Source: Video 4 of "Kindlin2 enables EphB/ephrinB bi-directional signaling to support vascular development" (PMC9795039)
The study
The authors ask whether the adaptor protein kindlin2 works with the cytoplasmic tail of the membrane ligand ephrinB2, and whether this matters for signaling between cells and for blood vessel development. In zebrafish they inject mRNA for ephrinb2a, either wild type or a mutant called 4A, in which the four residues of the tail's NIYY motif (the candidate kindlin2-binding site) are changed to alanine.

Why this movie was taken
It shows the 4A condition, for comparison with embryos given wild-type mRNA and with uninjected embryos. One living embryo at 30 hours post-fertilization is filmed; the methods state 500 pg of mRNA injected at the one-cell stage. Single panel, apparently transmitted light, with no fluorescent marker visible. Lines added by the authors outline the lumen of the artery (red) and the vein (blue); added arrowheads mark the direction of blood flow. Frame interval and scale are not given.

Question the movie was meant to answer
How do blood cells move through the artery and vein of an embryo given the 4A mRNA?

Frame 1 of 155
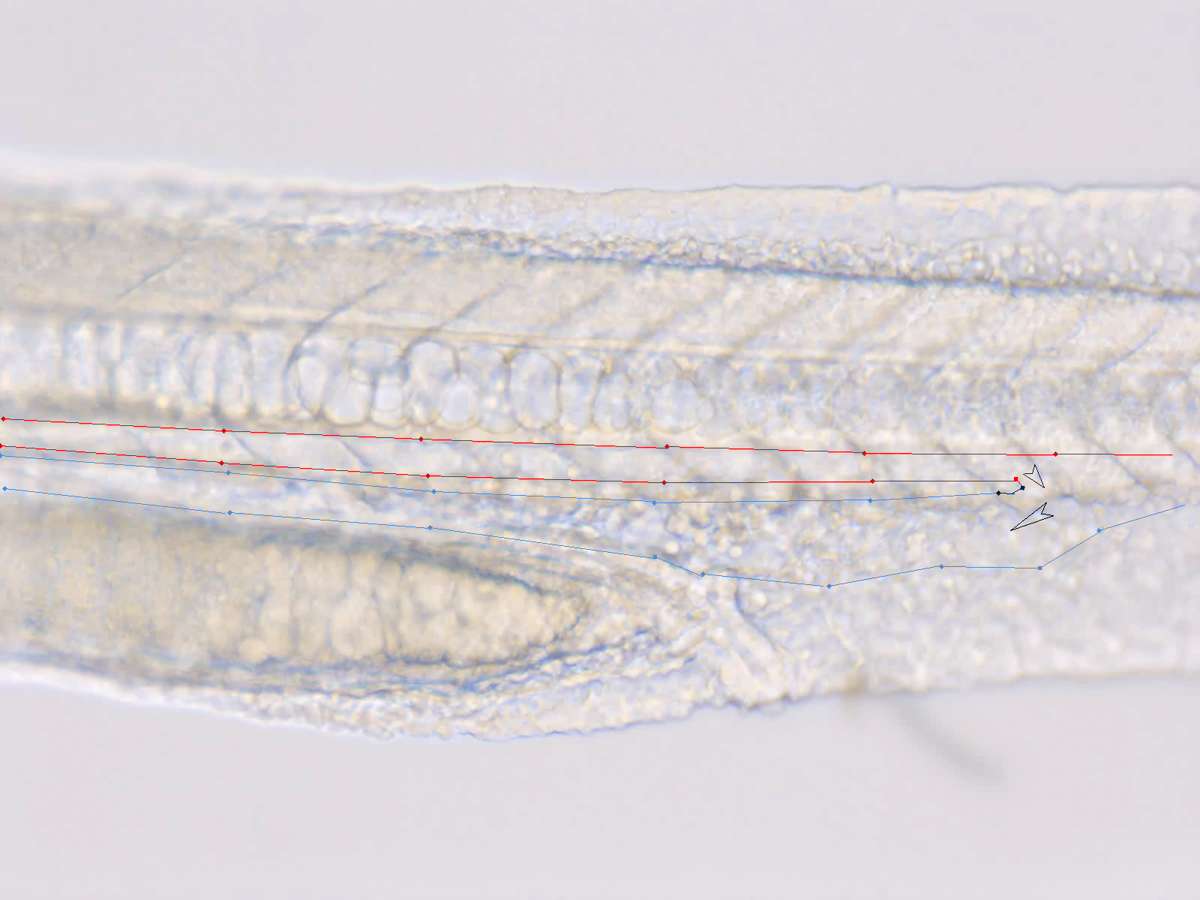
This is the trunk-to-tail region of a zebrafish embryo, with the head to the left, where the axial artery and vein form one circuit. The heart drives blood tailward through the dorsal aorta, and blood turns in the tail and returns headward through the caudal and posterior cardinal veins. The authors' arrowheads mark this loop.

In zebrafish, ephrinB2a is enriched in arterial endothelium and its receptor EphB4a in venous endothelium, and their contact signaling helps sort angioblasts into two separate vessels. Excess ephrinB2a could upset that sorting. The 4A protein keeps its extracellular domain but has lost the NIYY motif, so it tests whether any such effect needs the tail, possibly through kindlin2. Injected mRNA is not restricted to vessels, so other tissues could contribute.

Here the body axis looks well formed, with large vacuolated notochord cells, oblique somite boundaries and a tapering yolk extension. The outlined artery is a narrow, fairly even channel beneath the notochord. The vein runs below it, above the yolk extension, and widens behind it into a cell-rich region, probably the forming caudal vein plexus. The two outlines stay separate along most of their length. Transmitted light cannot confirm arterial or venous identity, and one still frame cannot show whether blood is moving.

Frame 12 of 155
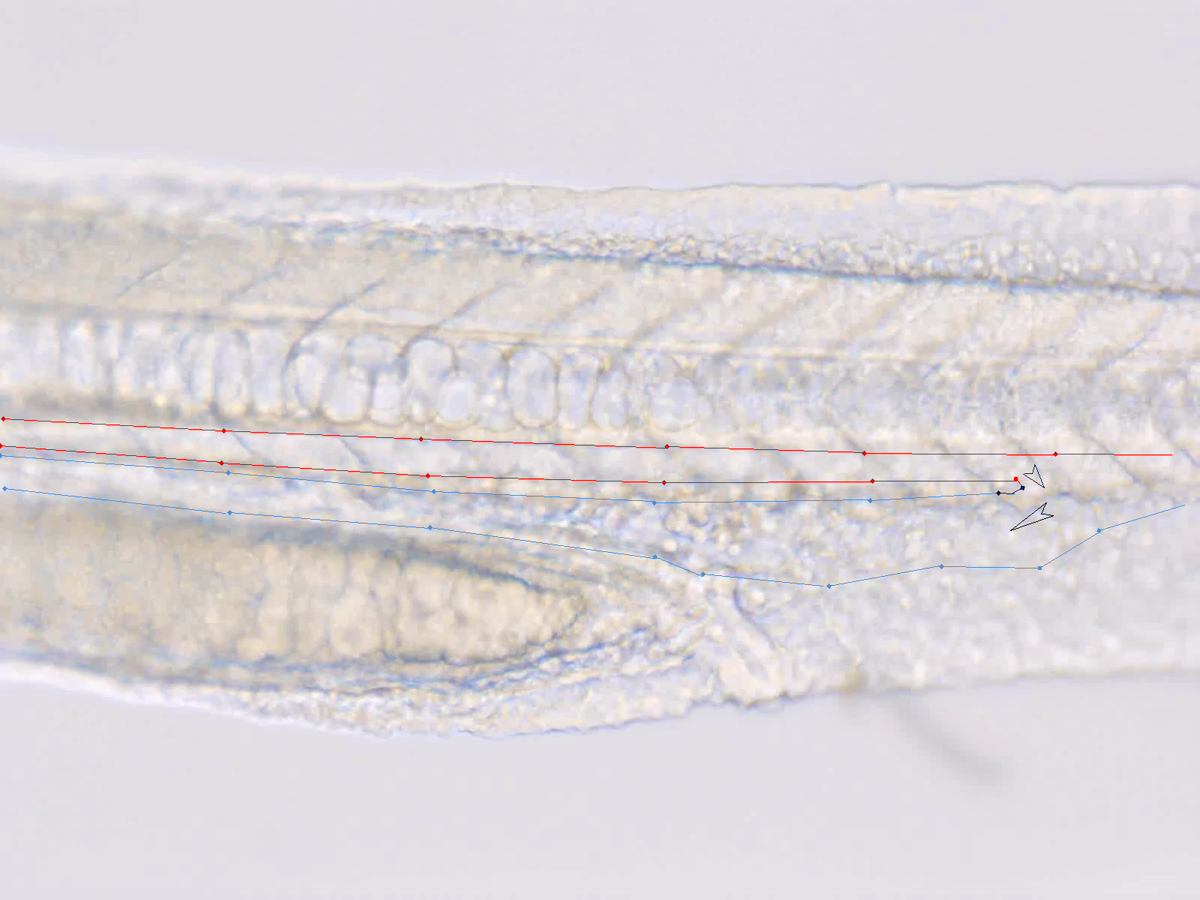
Blood is already flowing through both vessels in opposite directions, as an intact loop requires. Five single cells can be followed tailward in the artery and about seven headward in the vein. Above the yolk extension, one arterial cell advances nearly four artery widths, slowing midway and speeding up again at the end, as a heartbeat would make it do. The somite boundaries that cross it stay fixed, so this is blood and not tissue. In wild-type zebrafish the first trunk loop is running by about 26 hours (PMC7518251), so active flow is expected at this age.

A short train of cells reaches the tail end of the outlined artery. Beyond it, a few rounded cells rest in the tail end of the vein, and one cell behind the yolk extension sits almost still before it starts headward. Some cells are therefore held up for a time while others pass. Most of the packed cells in the widened vein do not move and could be plexus wall, stroma or retained blood cells.

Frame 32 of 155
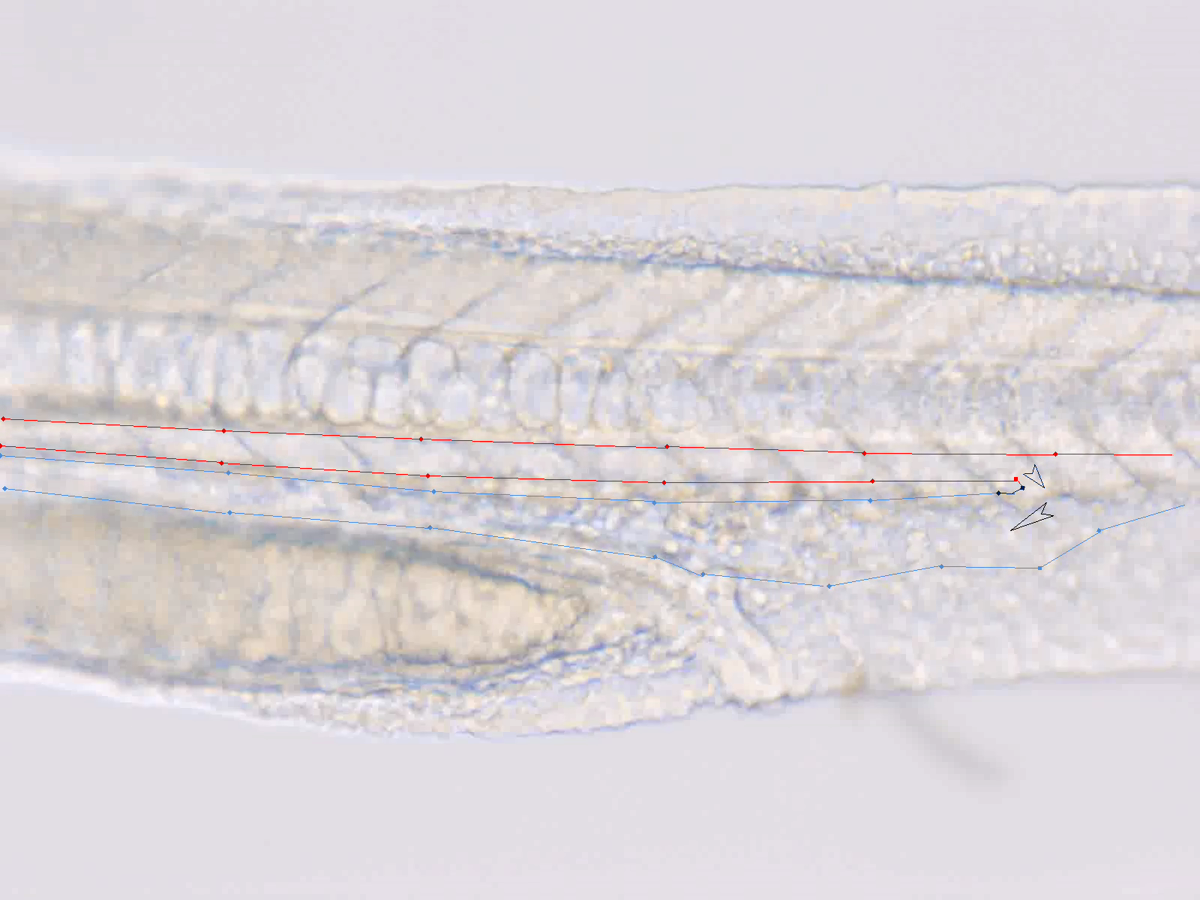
The circuit closes within view: blood leaves the artery and enters the vein near the authors' arrowheads. Early in the interval a cell at the tail end of the artery swings ventrally, joins the cells resting in the tail end of the vein, and probably later starts headward. Upstream, one arterial cell travels about ten artery widths tailward through the interval, and two more enter from the head side near its end. About nine cells can be followed headward in the vein, at roughly a third of an artery width per frame, against a little over half in the artery.

Arterial cells slow in the middle of the interval and speed up afterwards, which fits pulsatile drive from the heart. Venous speed varies less, as expected downstream of the plexus.

The cell that had been resting behind the yolk extension travels headward quickly at first, then slows to a creep beside the yolk extension. Contact with the vessel wall could cause that. Other venous cells pass it, so the channel stays open.

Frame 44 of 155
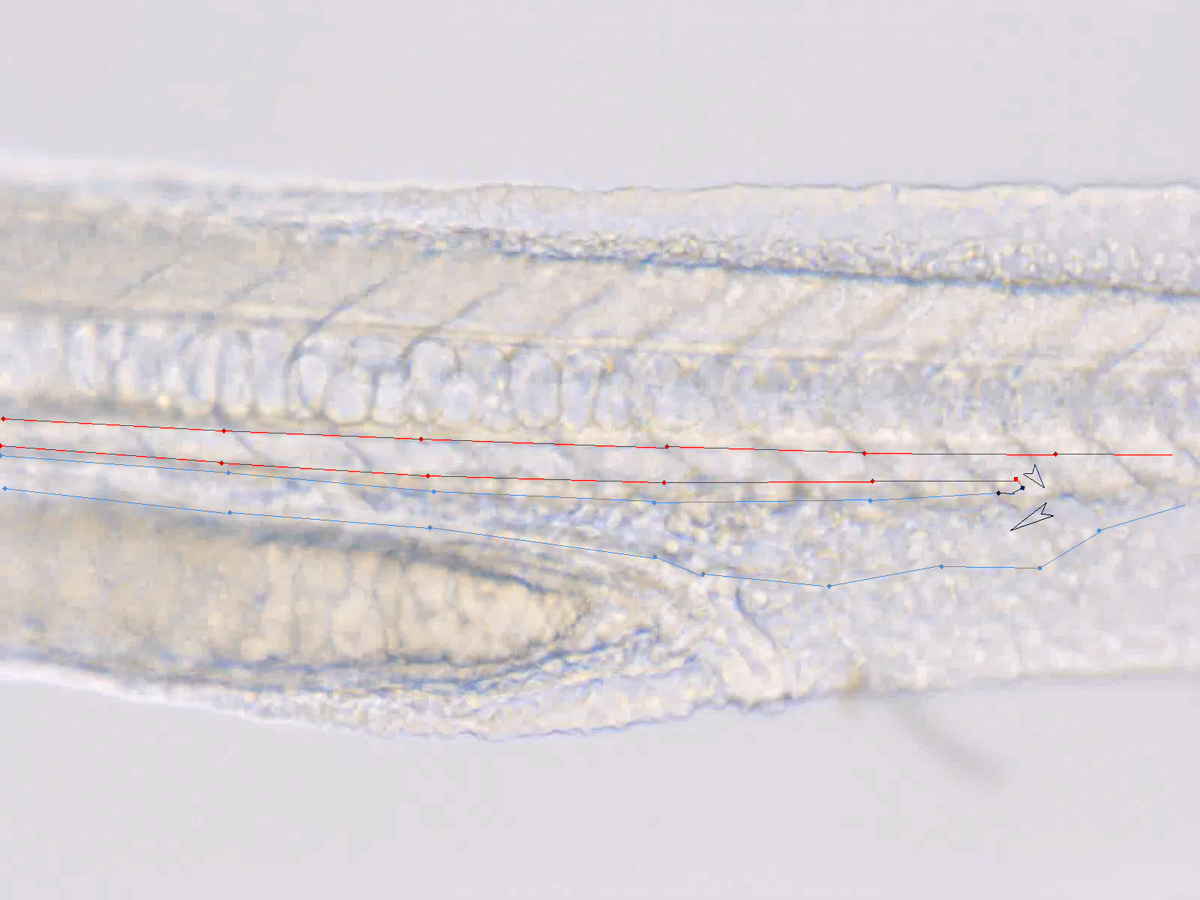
The artery carries several single cells tailward at different speeds. Two enter one behind the other, and the follower, moving about two-thirds of an artery width per frame, overtakes the leader above the yolk extension, after which the leader lags. Faster flow in the middle of the lumen and slower flow near the wall would produce this, though depth within the vessel cannot be read here. A third cell enters as the interval ends. These look like primitive red cells: they are round, of uniform size, and keep to the lumen while the somite boundaries stay fixed.

The vein returns about eight cells headward, most at roughly 0.3 to 0.4 artery widths per frame. One beside the yolk extension creeps at a small fraction of that, probably in contact with the wall. Arterial speed falls and then rises again toward the end, as the next heartbeat would make it do. Cells are few and widely spaced, but they move steadily. One embryo cannot tie this sparseness to the 4A protein.

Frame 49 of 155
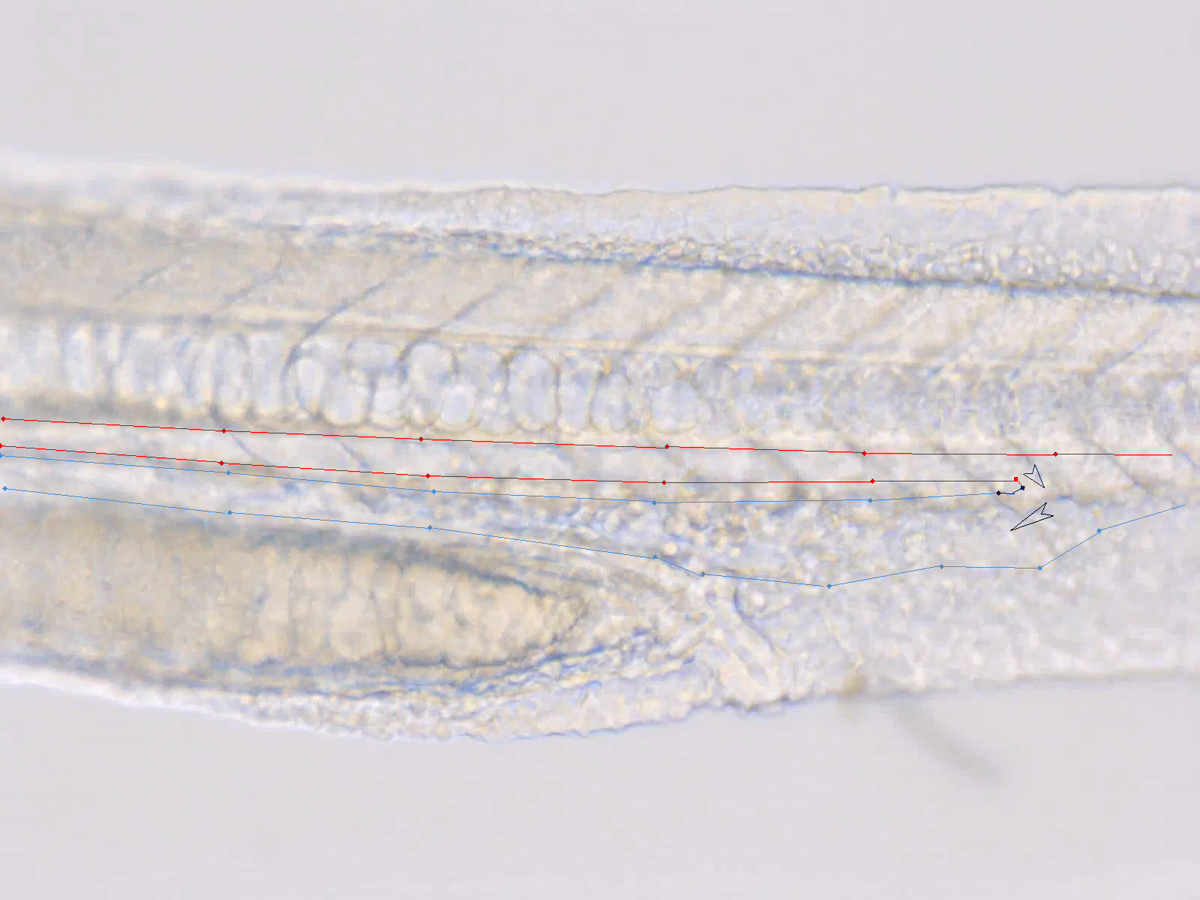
Blood keeps circulating as the pulse passes its peak and slows. Above the yolk extension one arterial cell advances about two artery widths tailward and a faster one ahead of it more than three, or roughly 0.45 to 0.7 widths per frame. A third arterial cell lags behind the faster one, so speed differs from cell to cell, as expected if some travel near the wall and others in midstream.

The vein carries about nine cells headward, most at 0.35 to 0.5 artery widths per frame. Near the head side several run close together in file. One cell beside the yolk extension only creeps, and cells at the tail end of the vein stay put, so local hold-up coexists with open flow. The fixed patches around them are probably vessel wall, overlying tissue or plexus cells.

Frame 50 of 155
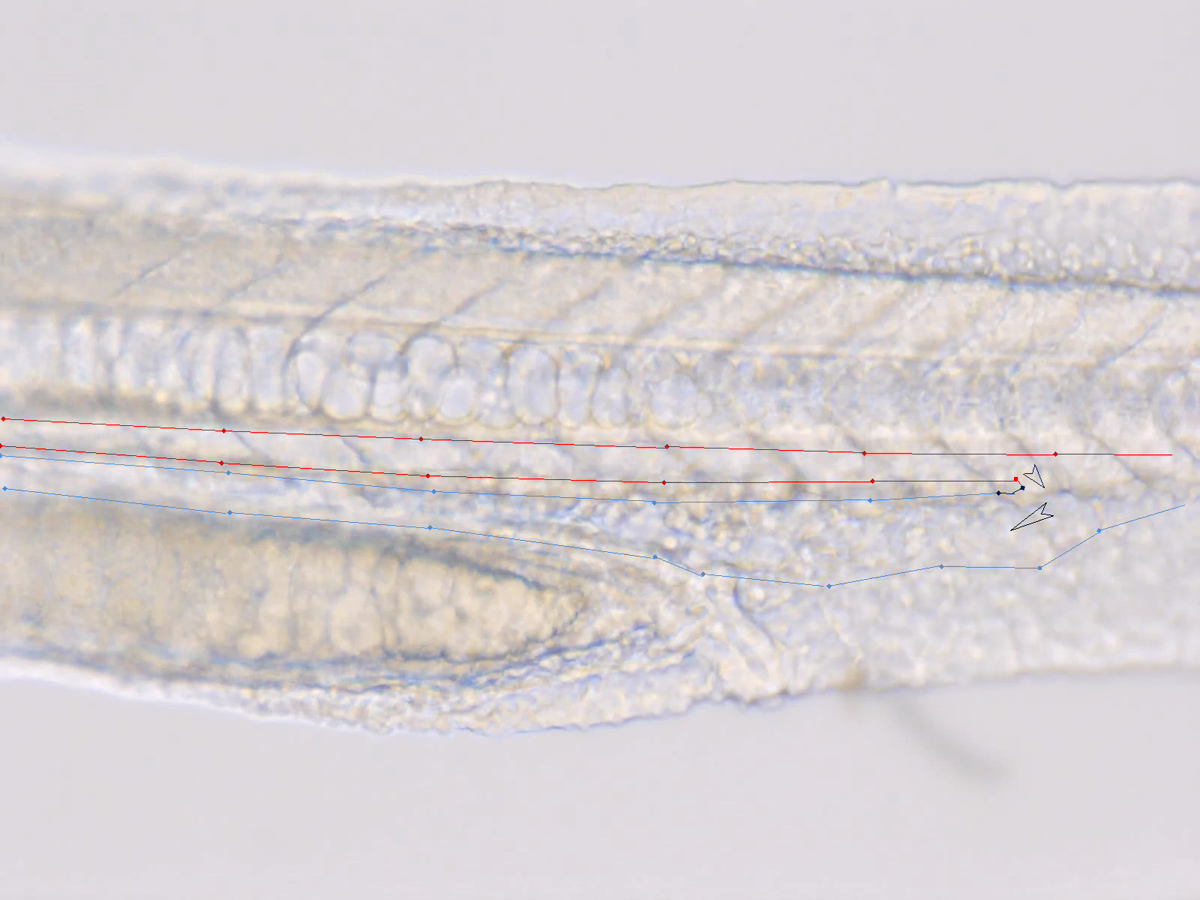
Flow continues even though the whole trunk jumps dorsally by about a fifth of an artery width. Relative to the tissue, a cell above the yolk extension moves about 0.4 artery widths tailward in the artery, and about eight venous cells move headward, typically by a third of a width. This is a slow phase of the arterial pulse.

The trunk, the ventral tissue and the tail-side somites all shift by the same amount, with no bending or shortening. Muscle contraction would be expected to move some parts more than others, so a bump to the mount or stage is likelier than a twitch. The drawn outlines do not follow the tissue, so their mismatch says nothing about vessel width.

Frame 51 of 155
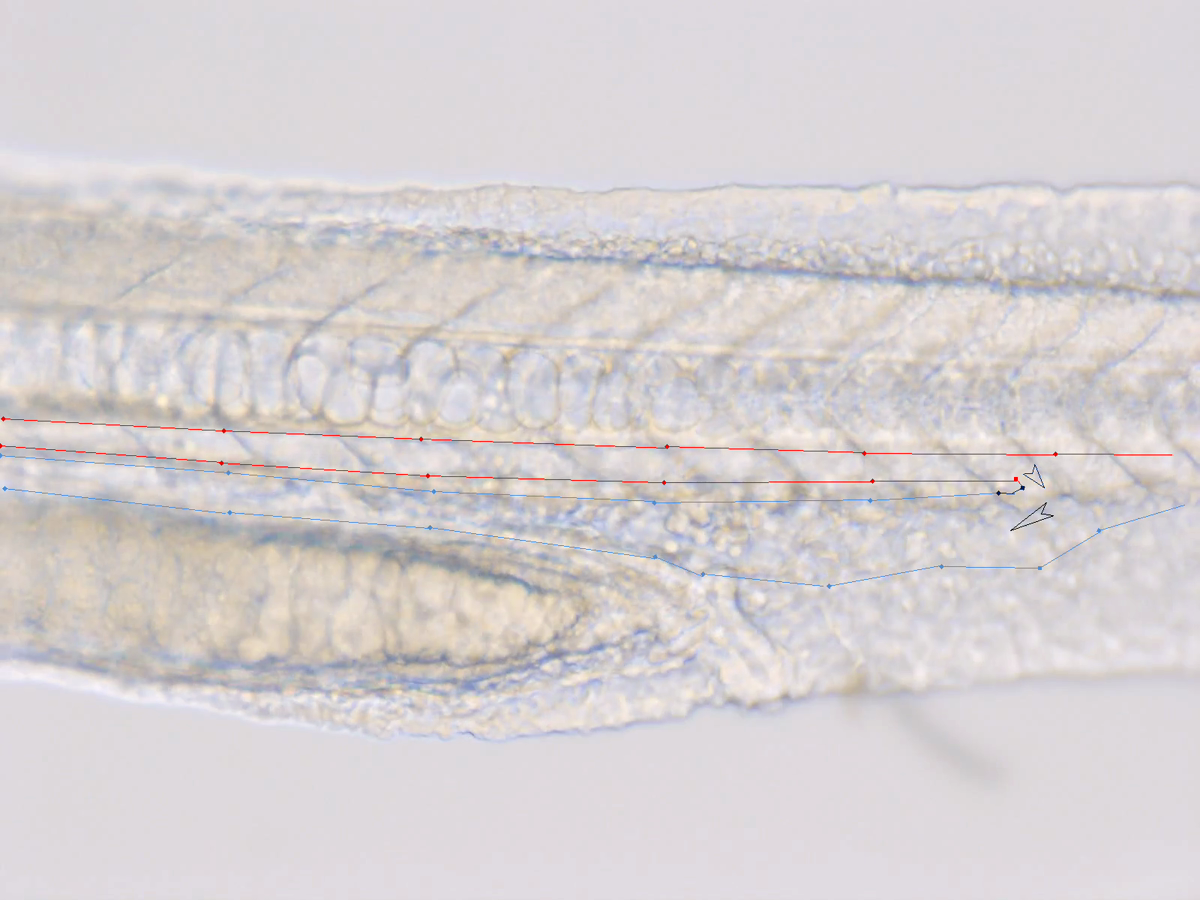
The trunk settles back ventrally by about one-seventh of an artery width while blood keeps moving in both vessels. The arterial cell above the yolk extension again advances about 0.4 artery widths tailward relative to the tissue, close to its previous step, so the pulse is still in its slow phase. About eight venous cells move headward, mostly by 0.2 to 0.5 widths; the creeping cell beside the yolk extension barely moves.

Because the trunk, ventral tissue and tail shift together without bending, the return looks like the mount or stage settling, and local muscle contraction is unlikely. The displacement is smaller than the cells' own step and is shared by all the fixed structures, so the two motions can be told apart.

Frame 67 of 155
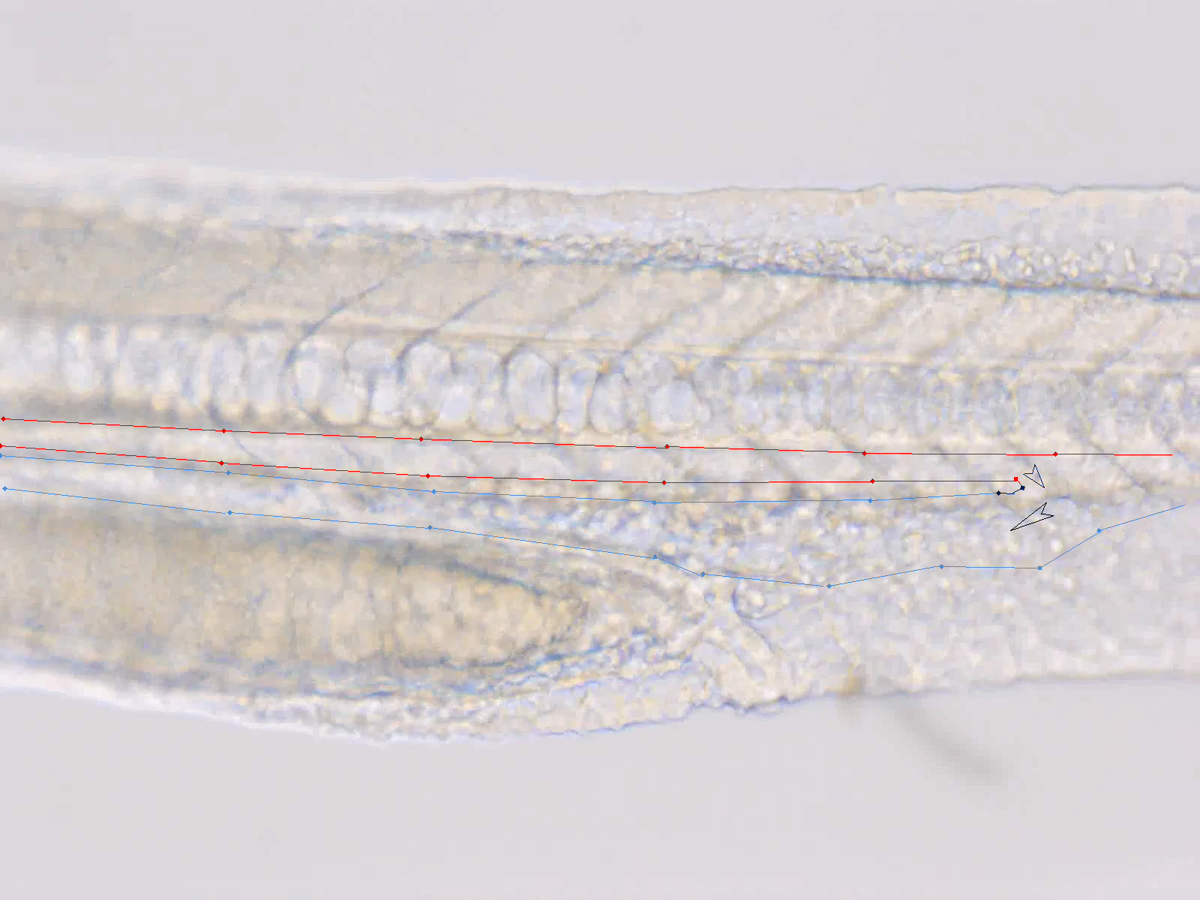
Circulation runs through another heartbeat. Arterial cells speed up early in the interval and slow toward its end, all keeping to the tailward direction. A cell above the yolk extension travels about six artery widths, and a new one enters from the head side part-way through and covers more than four. The vein returns about a dozen cells headward, most at 0.2 to 0.45 artery widths per frame. One cell beside the yolk extension creeps along, and a few that had rested at the tail end of the vein start to move headward, so their retention was temporary.

Twice, including at the end, the trunk loses some sharpness while the tail-side somites gain it, so the embryo tilts slightly or the focus shifts. Some cells fade from view then, but those that remain visible keep their course. The tissue patches in the vein stay with their neighbours and are wall, overlying tissue or plexus cells, not the flowing blood.

